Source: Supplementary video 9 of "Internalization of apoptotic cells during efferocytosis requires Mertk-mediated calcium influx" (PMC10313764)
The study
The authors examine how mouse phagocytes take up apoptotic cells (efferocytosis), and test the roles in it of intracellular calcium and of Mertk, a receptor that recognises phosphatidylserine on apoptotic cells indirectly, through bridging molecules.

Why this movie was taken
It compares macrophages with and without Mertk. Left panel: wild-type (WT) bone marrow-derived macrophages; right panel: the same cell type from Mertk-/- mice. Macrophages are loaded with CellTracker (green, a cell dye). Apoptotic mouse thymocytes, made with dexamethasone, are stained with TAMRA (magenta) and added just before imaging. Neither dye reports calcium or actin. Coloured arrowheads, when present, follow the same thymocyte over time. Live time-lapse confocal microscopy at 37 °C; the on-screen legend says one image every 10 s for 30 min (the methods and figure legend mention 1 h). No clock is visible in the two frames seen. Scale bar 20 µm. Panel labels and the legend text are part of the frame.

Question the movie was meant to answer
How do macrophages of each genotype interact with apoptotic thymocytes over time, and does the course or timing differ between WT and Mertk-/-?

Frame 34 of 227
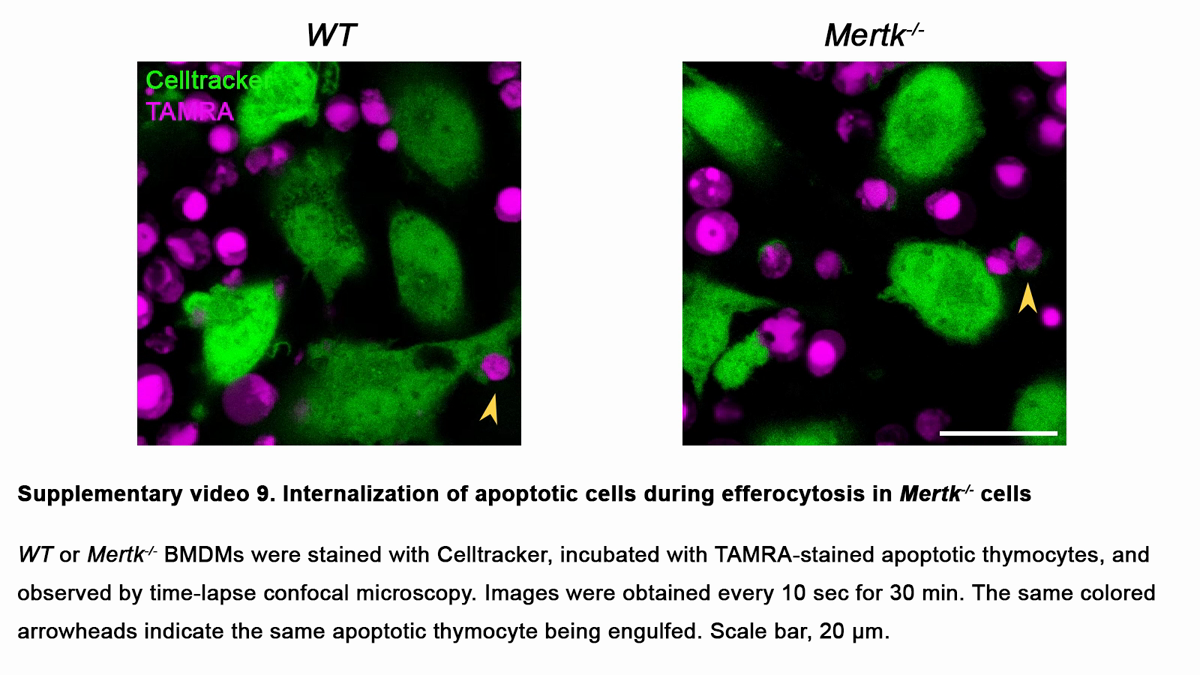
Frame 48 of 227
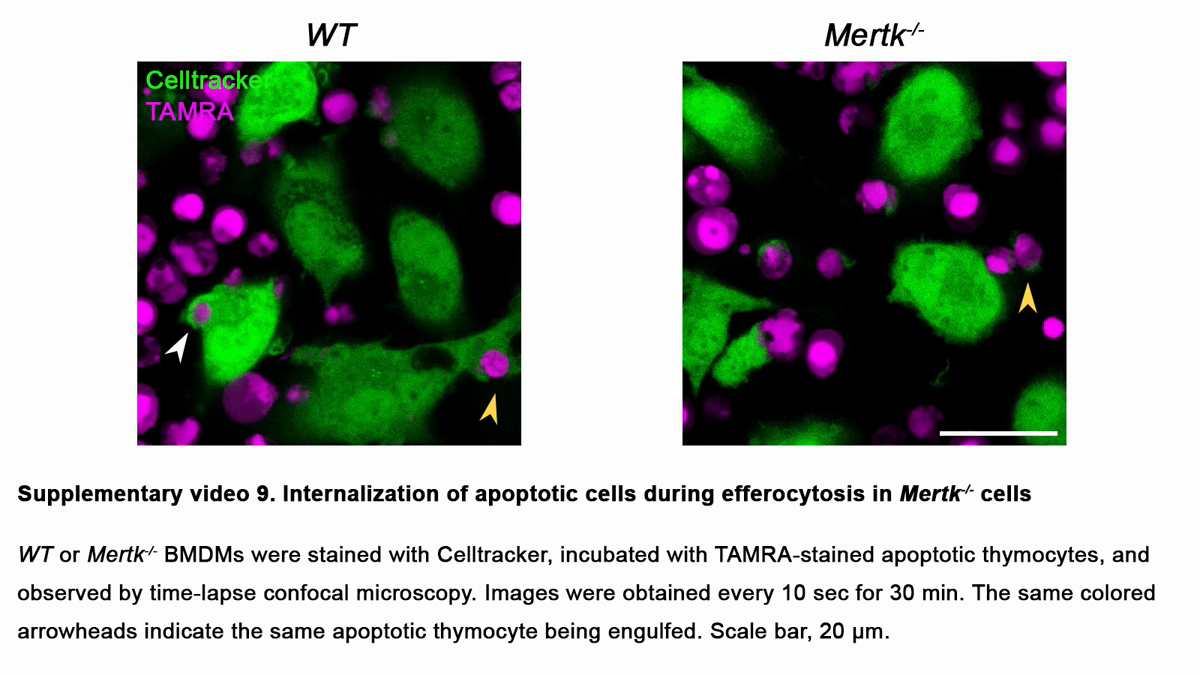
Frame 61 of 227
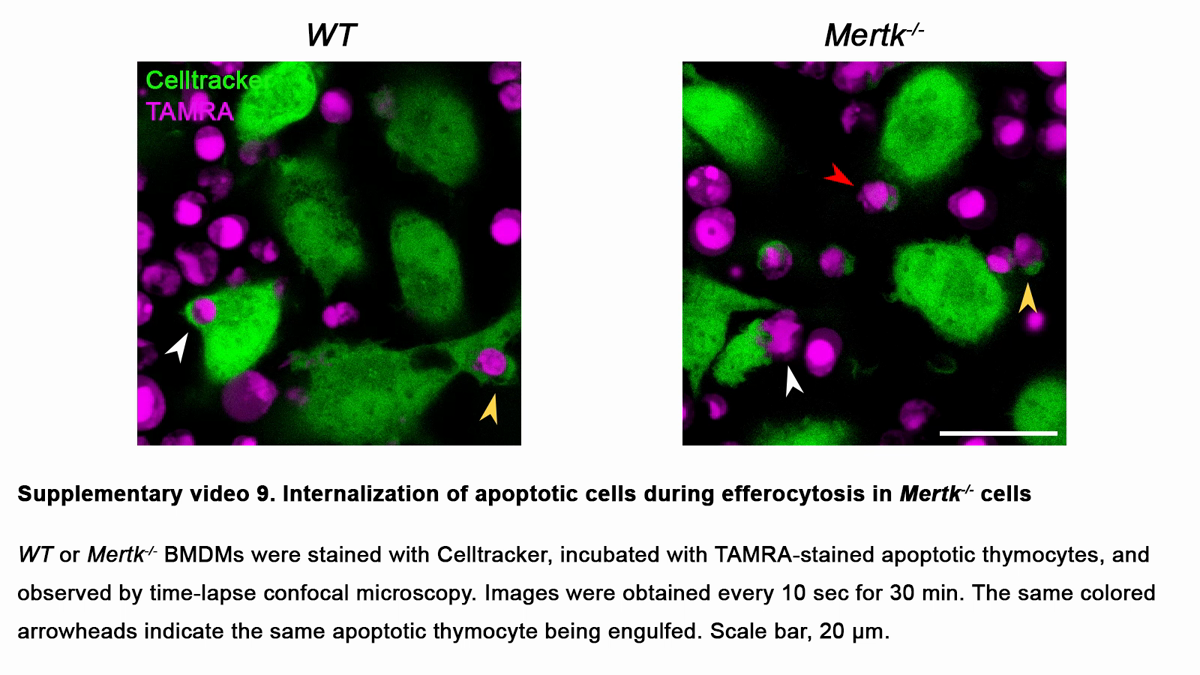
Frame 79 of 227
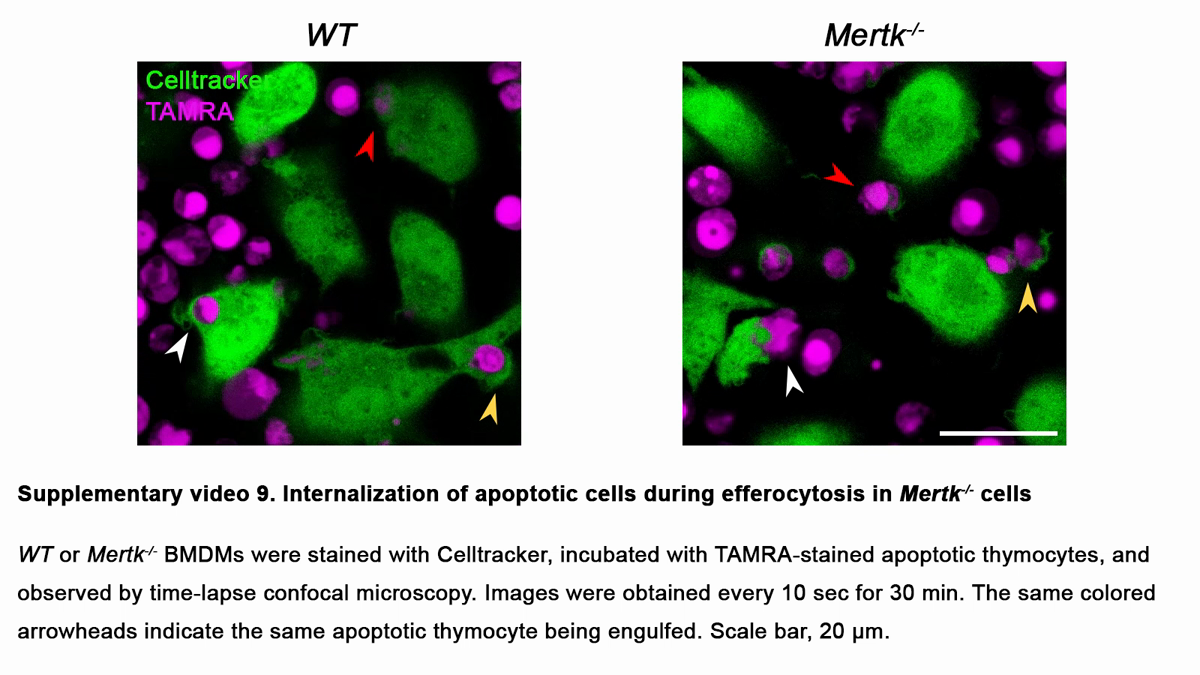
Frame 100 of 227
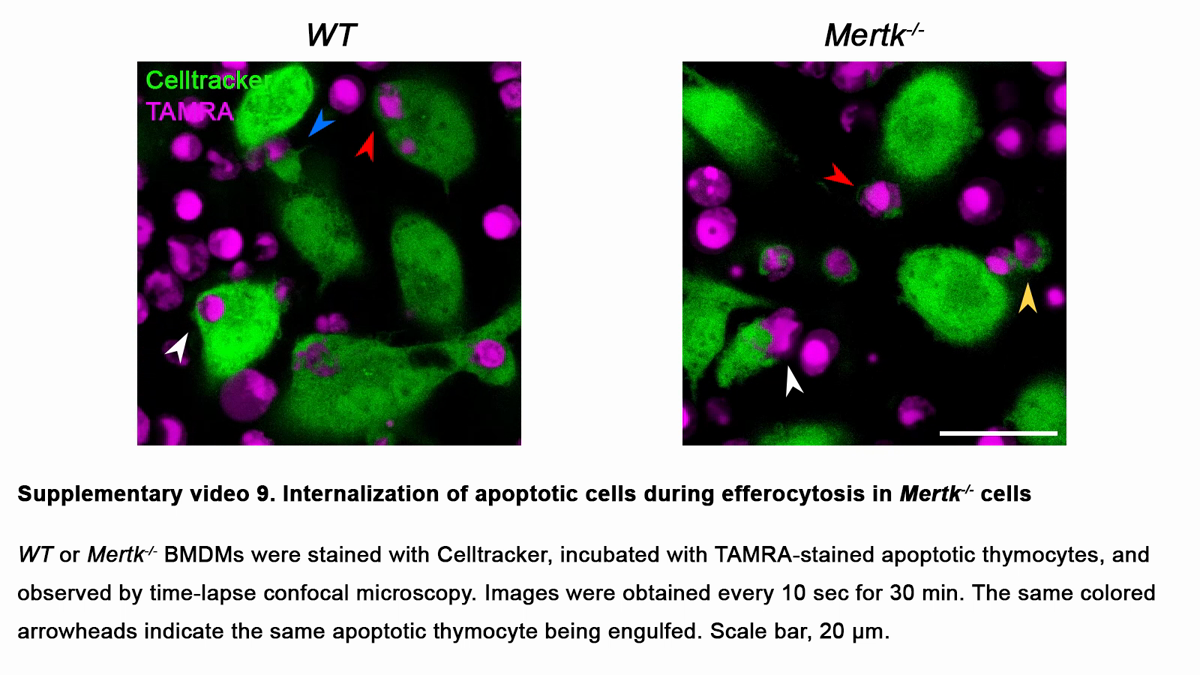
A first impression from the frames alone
Mertk-/- cups wait in a long partial state and then advance at closer to WT speed. Seen: Mertk-/- corpses remain with partial crescents for many minutes, then gain most of their rim in a shorter period, at different times for each corpse. The WT yellow cup goes from contact to a nearly complete rim without such a pause. Established: Mertk signals to Rac and actin, and other phosphatidylserine receptors and integrins exist. Inference: Mertk may mainly set the chance of a contact turning into an advancing cup, a switch-like delay rather than a uniformly slower cup. Rim coverage comes from one section and one measured WT cup.

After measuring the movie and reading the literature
One of five mutant engulfments clearly pauses midway
In one movie of macrophages lacking Mertk, only one of five followed engulfments clearly stops part-way and then restarts, and a normal macrophage's engulfment can be just as slow, so the idea that Mertk acts as a start switch rather than a speed control is not shown.

Mertk helps macrophages act on a bound apoptotic cell. The first reader proposed that without it a cup waits, then advances at about normal speed. The decisive test, waiting time from first touch in many cups of both genotypes, cannot be run here: the one clean WT cup is already about one third formed in the first image. The speed test could be run once, and went against the proposal.

I measured how much of each corpse's outline is bordered by macrophage dye over 151 unique images, 25 min. Going from 40% to 90% took WT yellow 4.2-4.3 min. Four of five Mertk-/- corpses took longer, 6.7-19.5 min; the fifth took 3.3-5.7 min. But WT blue took 8.8-13.5 min, longer than three of the five mutants. The movie alone therefore does not separate the genotypes; the delay rests on the paper's 17 and 16 targets in Fig. 5F.

A mid-cup pause followed by completion is clear in one of five Mertk-/- corpses. White holds near one third coverage for 5-7 min, then two arms close round it; a model with a pause wins by dBIC 22-23. After the pause it advances at 0.07 of the outline per minute, about 0.6 of WT yellow's rate. Yellow and red are fitted as well by one slow ramp, their rims being patches from several sides. Left is also two-phase, but slows at about 82%, the opposite order. Right is ambiguous and later loses its rim, perhaps by leaving the plane.

Peak two-minute rates do overlap WT, but such maxima run high. WT blue is flat for about 5 min, though a second macrophage touches it, and another WT-touched corpse never gains a cup. Pauses are thus not shown to be special to the mutant.

No cause was tested. Two beads on one calcium-depleted cell also look partly cupped for long in video 4, by eye only. The authors plot a single total time and say they cannot separate extension from closure. Mertk-/- points in Fig. 5F look split, but that is untested and WT has slow points too.

Stalled cups are known after Myo1e/f loss, and a MerTK-dependent cup step in retinal epithelium. Left as new: one paused cup, in one plane of one movie. The switch model is undecided. Tracking rims in three dimensions from first touch, in many cups of both genotypes, would decide it.

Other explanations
(1) Waiting switch followed by WT-speed advance: about 12%. For: white's pause; overlapping peak 2-min rates; Mertk-/- points in Fig. 5F that look split, about 5-9 and above 13 min (by eye, n=16, untested, and perhaps including these same corpses). Against: no consistent pause in yellow, red or right; white restarts at about 0.6 of WT yellow's rate; left slows late, not early; WT in Fig. 5F also has points near 12 and 18 min.
(2) Single-plane or geometry effect: about 15% as the main cause of the apparent pauses. For: eaters' bodies are often out of plane; the unmarked right corpse gains and then loses its rim after about 17 min; WT red and white move into the plane; white is lobed with a cavity. Against: white's arms advance progressively within the plane.
(3) Ordinary variation with no genotype part in the pauses: about 13%, not excluded. WT blue is flat for about 5 min before rising, and one large corpse touching a WT macrophage stays at about 0.2-0.5 coverage all movie without a cup seen. Neither is a clean match to white: the first touches two macrophages, the second may not be a suitable target.

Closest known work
Nearest: PMC10313764 (source, opened): same movie and delay; it does not show a rim time course or a pause. What is left as new is one paused-and-restarted cup and the per-corpse traces.
PMC13142426 (preprint, opened at search words): macrophages without Myo1e/f show stalled cups and repeated attempts on IgG beads. Same kind of event; different genes, receptor and target.
PMC8394172 (opened at search words): MerTK-deficient retinal pigment epithelium does not form cups although Rac1 is activated; ROCK inhibition rescues. A MerTK-dependent step, but failure rather than delay, and another cell type.
PMC4669813 (opened at search words): Mer tethering and kinase-dependent engulfment are separable; no cup kinetics in the passages seen.
PMC2991294 and PMC8534458: abstracts only (cup-shape variability; Mertk-driven calcium entry).
Six searches gave no paper that measures waiting and advance separately in Mertk-/- efferocytosis; titles and abstracts of the open part of PMC only.

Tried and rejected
Automatic centroid tracking failed for Mertk-/- yellow (jumped to a neighbour) and both unmarked corpses (seeds off target); hand-keyed positions were used. Peak 2-min rate was not accepted as proof of WT speed. WT white and red were left out of rim coverage because they enter the plane already at or in the cell, which leaves two measured WT engulfments, one of them unclean. My first draft compared the mutants with WT yellow alone and left out WT blue's 8.8-13.5 min; corrected here.

